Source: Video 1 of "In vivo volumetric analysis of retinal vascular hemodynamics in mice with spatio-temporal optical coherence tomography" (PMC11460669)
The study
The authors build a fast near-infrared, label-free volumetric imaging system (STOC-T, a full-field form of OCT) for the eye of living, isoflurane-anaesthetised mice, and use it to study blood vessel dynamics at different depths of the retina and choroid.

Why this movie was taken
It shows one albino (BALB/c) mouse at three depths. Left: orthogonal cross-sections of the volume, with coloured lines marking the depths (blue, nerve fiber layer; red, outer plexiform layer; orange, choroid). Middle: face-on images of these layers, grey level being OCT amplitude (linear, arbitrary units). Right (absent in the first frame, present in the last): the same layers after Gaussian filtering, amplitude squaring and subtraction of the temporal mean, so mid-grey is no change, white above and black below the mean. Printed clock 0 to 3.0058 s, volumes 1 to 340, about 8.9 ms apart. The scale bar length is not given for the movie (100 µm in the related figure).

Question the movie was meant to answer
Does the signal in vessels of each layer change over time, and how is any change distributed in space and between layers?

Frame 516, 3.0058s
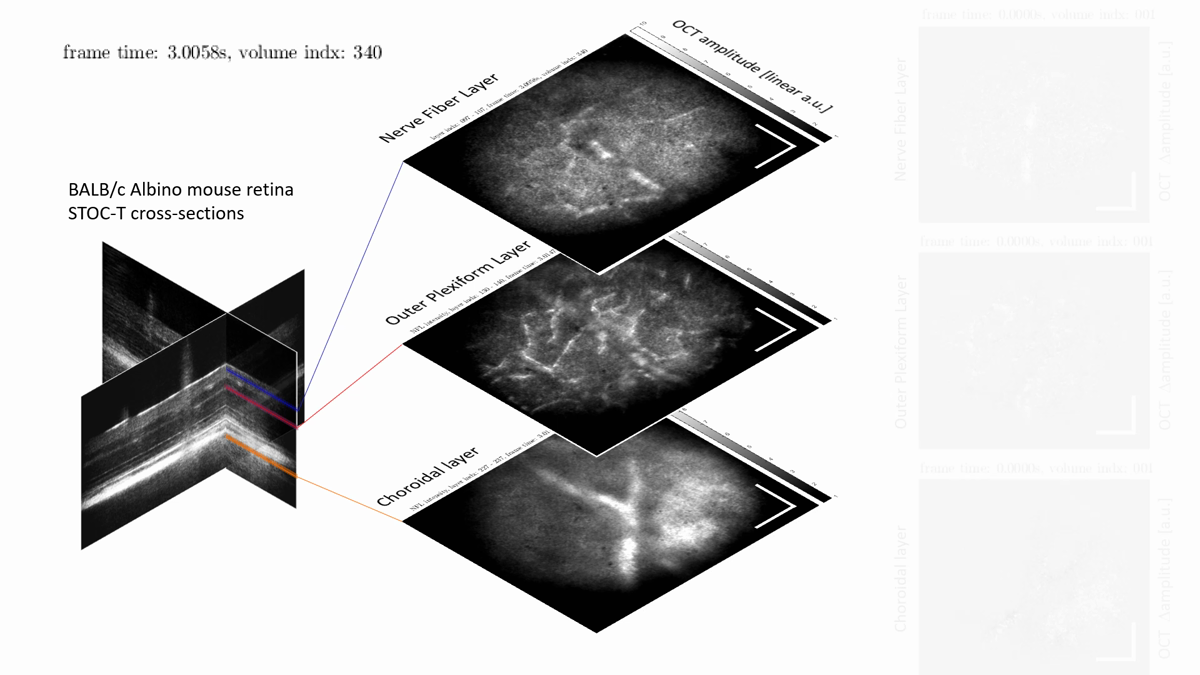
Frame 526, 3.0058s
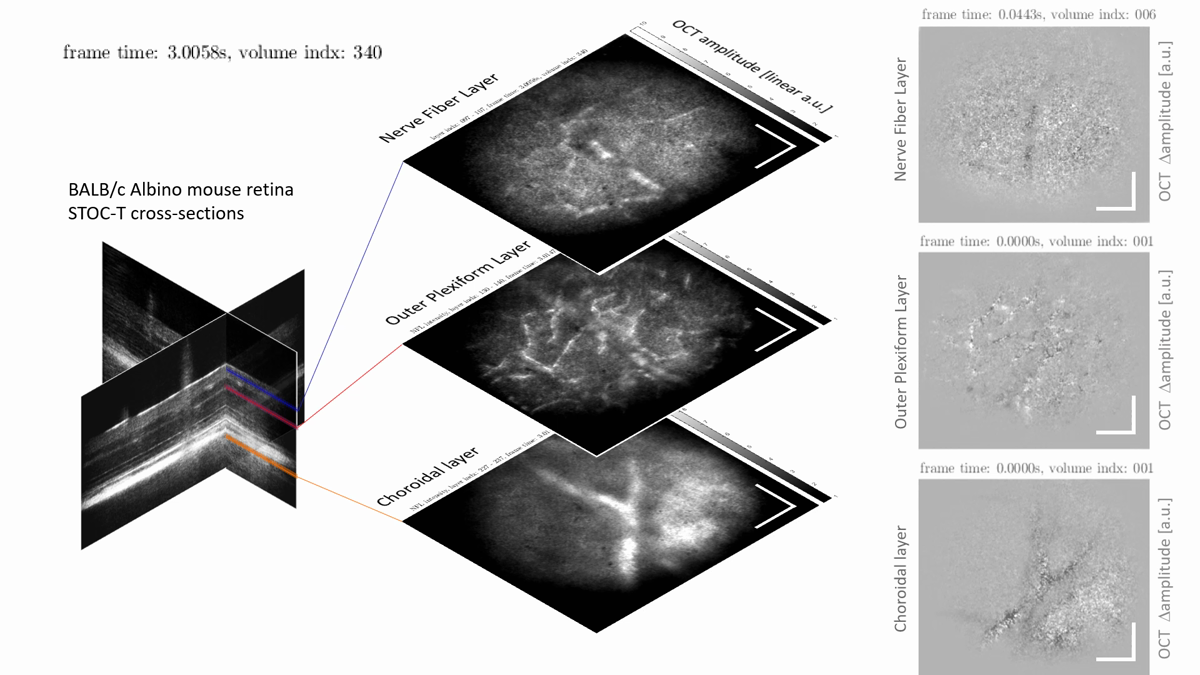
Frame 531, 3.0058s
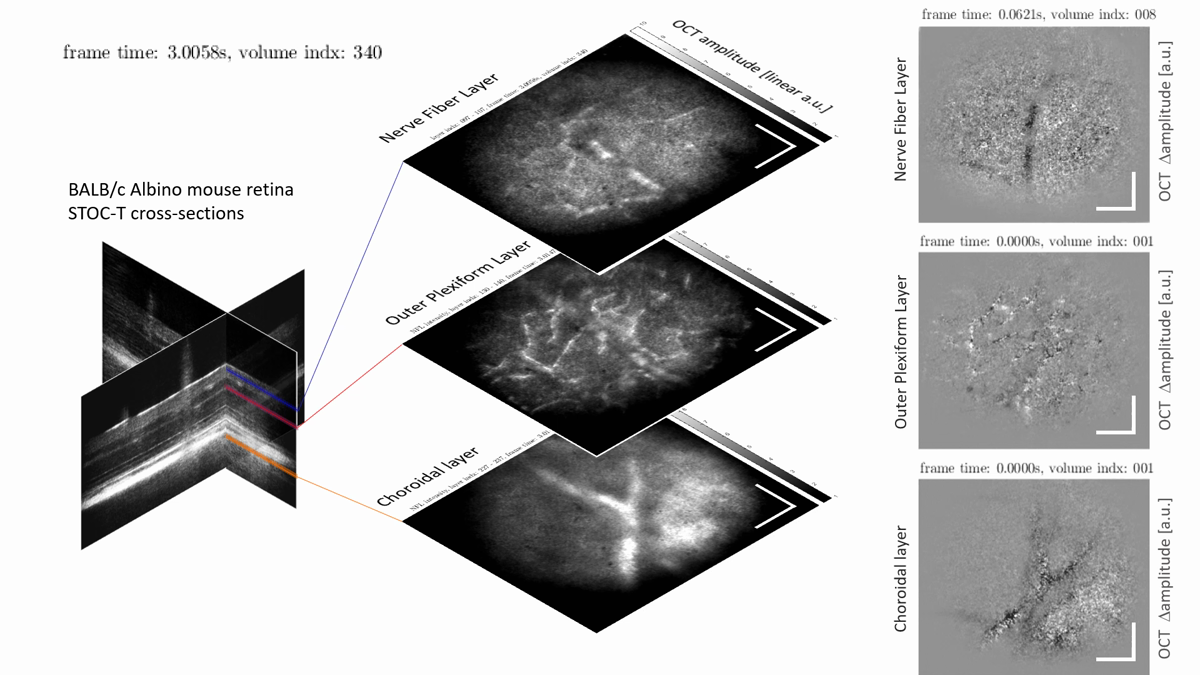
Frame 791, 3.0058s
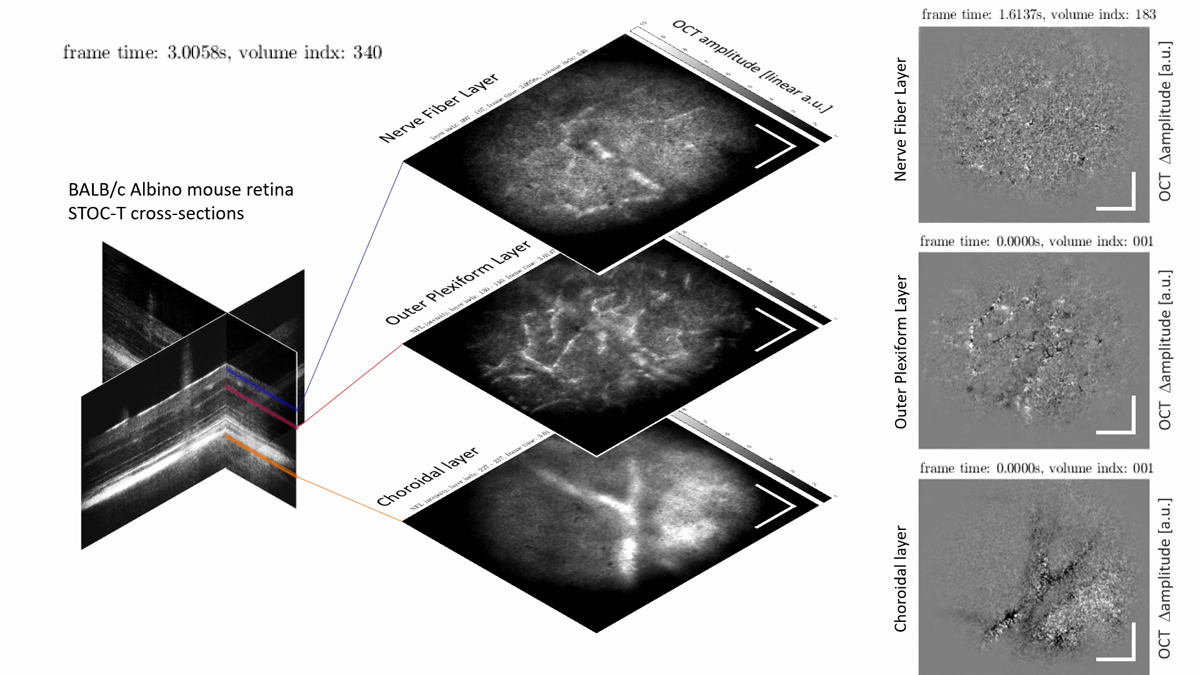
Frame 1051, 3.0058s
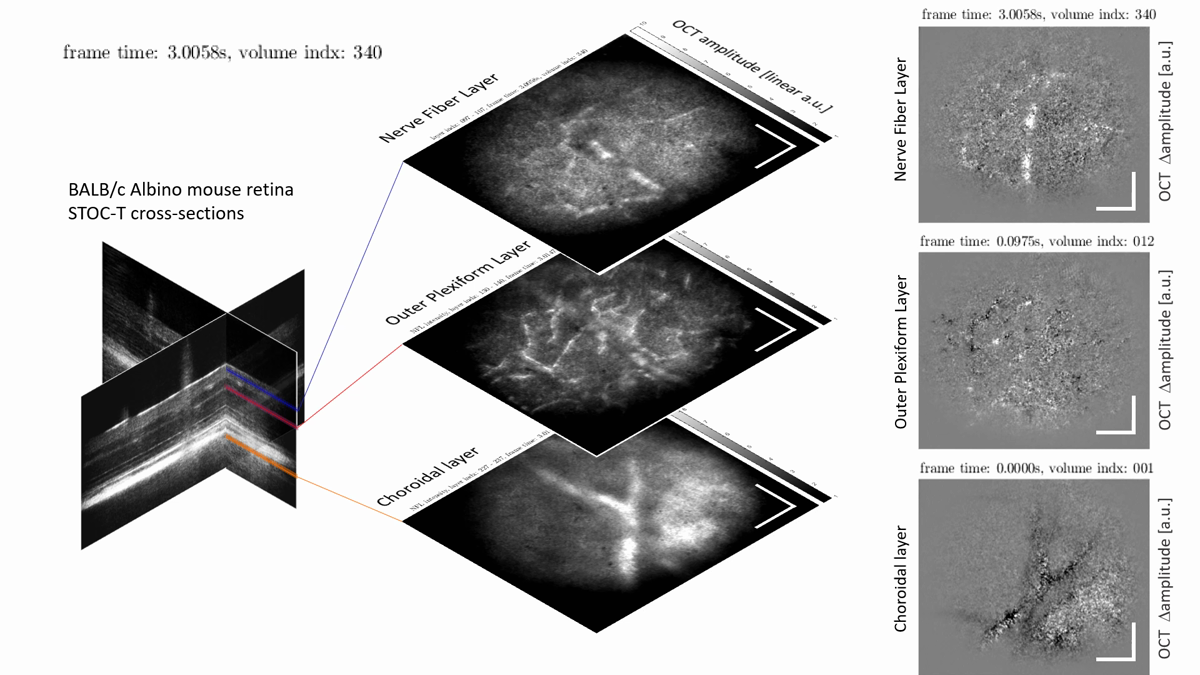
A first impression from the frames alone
First and last volumes look almost identical down to the capillary speckle, although 3 s of change lies between them. Seen: the outer plexiform map stamped 0.0000 s (e.g. frame 530) and the one stamped 3.0058 s (e.g. frame 1590) share the same bright spots on the arc, dark beads and bright lower patch. The map at 2.908 s (frame 1531), only about 98 ms before the last, is different. The choroidal maps at 0 and 3.0058 s also match closely: dark Y, bright side patch. A matching heartbeat phase could restore the Y or the superficial vessel, but not a speckle-scale pattern in capillaries that otherwise change segment by segment. Inference: the temporal Gaussian filter probably wraps around (circular, Fourier-domain), so the first and last few volumes are averages of each other. If so, start and end states are not independent, and the shared final state in notes 8 and 10 is partly manufactured. A physiological return of every capillary segment to its starting state is very unlikely.

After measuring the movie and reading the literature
Movie's matching ends come from circular time filtering
The first and last images of this mouse-eye movie match down to the grain because the recording was smoothed in time as if its end joined its beginning, not because the capillaries returned to their starting state.

If the match were biological, every capillary segment in the mouse's outer plexiform layer, the choroidal Y and the superficial vessel would have returned after three seconds to the same state, grain included. The match is real in 8 of 8 panels that can be compared clearly, all from one recording of one mouse. In the deviation maps, volumes 1 and 340 correlate at 0.955 (OPL) and 0.960 (choroid), whereas the first map matches mid-movie maps at no better than 0.27 and 0.43, whatever the heartbeat phase. They are not copies: about one pixel in nine is identical.

The unfiltered volumes and the code are not available, so the cause is inferred from fingerprints. Movie 2 shows the same recording with all 340 volumes, and its panels also close on themselves, at 0.93-0.95, close to what neighbours show. Power drops 28- to 50-fold in one frequency bin near 9 Hz. The same cut appears in all three layers of the main movie, including the capillary layer, and the best-fitting period is the record length, 340 volumes, in 3 of 3 layers, though 341 is nearly tied. Choroidal correlations across the seam equal interior ones. A Fourier low-pass, which treats the record as a loop, does all of this.

An independent check comes from traces plotted in Movie 2, which keep the 12 Hz harmonic that the images have lost. A circular 9 Hz filter of those traces predicts the image pixels at the ends better than reflected ends in 4 of 4 segments; the choroid's last volumes still miss somewhat. Simulated circular filters give end correlations of 0.94-0.96, non-circular ones zero. Movie 3, a different recording, shows neither match nor cut, so the claim covers 1 of 2 recordings.

The first reader was right about wraparound and wrong about the filter: it is not a temporal Gaussian, and it already sits in the panels labelled amplitude. Similar 'unfiltered' ends, their proposed refutation, therefore cannot refute. The paper mentions Gaussian filtering for the video and a 6.25 Hz low-pass for one figure panel; I found nothing about this filter or its ends, and Figs. 3-6 do not show them.

Consequences are modest. Roughly five volumes at each end (about 45 ms; inferred) should not be compared as independent start and end states, and pulse shapes in the images lose their sharp upstroke. The 6 Hz pulsation and the opposite phase of the superficial vessel and the deeper signal also appear in the plotted traces, so they stand.

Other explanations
1. Physiological return at matching heartbeat phase. For: real ~6 Hz pulsation, and correlations oscillate with it. Against: no pair 60-300 volumes apart exceeds 0.36 (OPL) or 0.54 (choroid); grain matches at 0.94-0.95; the plotted NFL trace does not return. ~1%.
2. Circular temporal Gaussian (first reader). For: simulated wrap gives 0.94; the paper says 'Gaussian filtering'. Against: flat passband with a sharp cut. ~1%; the paper's Gaussian may be spatial (inference).
3. Duplicate, loop or poster frame. Against: 11-12% of pixels identical; match decays smoothly on both sides of the seam, in two movies. <1%.
4. Registration of all volumes to volume 1. Against: would act on every volume, not the last five. <1%.
5. Non-circular smoothing. Against: simulated reflected Gaussian and forward-backward Butterworth give end correlations of -0.01 and 0.00; reflected ends fit worse in 4 of 4 segments. <1%.

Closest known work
PMC6566558 (opened) is nearest: the DFT implicitly treats data as periodic and mismatched borders cause artefacts. Same principle; there in image space for registration, here in time in an OCT movie.
PMC11460669 (opened): the source; discloses a 6.25 Hz low-pass for one panel, not this filter or its end effect.
PMC9676634 (opened, keyword search, no match) and PMC13210890 (opened by keyword): STOC-T papers; passages found do not describe it.
PMC3391960 (not opened; search text only): filter artefacts in electrophysiology.
Left as new: nothing biological; only that this movie is affected. Circular convolution by FFT filtering is textbook knowledge.

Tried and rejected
A first look at the main-movie amplitude panels read 0.68-0.78 first/last, seemingly weaker; a check showed the last sampled frame is volume 338, and the value is what 3 volumes apart gives. Digitised Movie 2 traces have gaps at the outermost 1-3 volumes, filled by interpolation or extrapolation, so I use six-volume RMS, not single end values. Trace and pixel regions are not identical. Movie 3: volumes detected by image change (224 for 216, some duplicates), enough for the end test. Refiltering raw images with other boundaries was impossible; plotted traces and simulated noise stood in. OPL spectrum comes from every fourth frame (129 samples) by least squares.

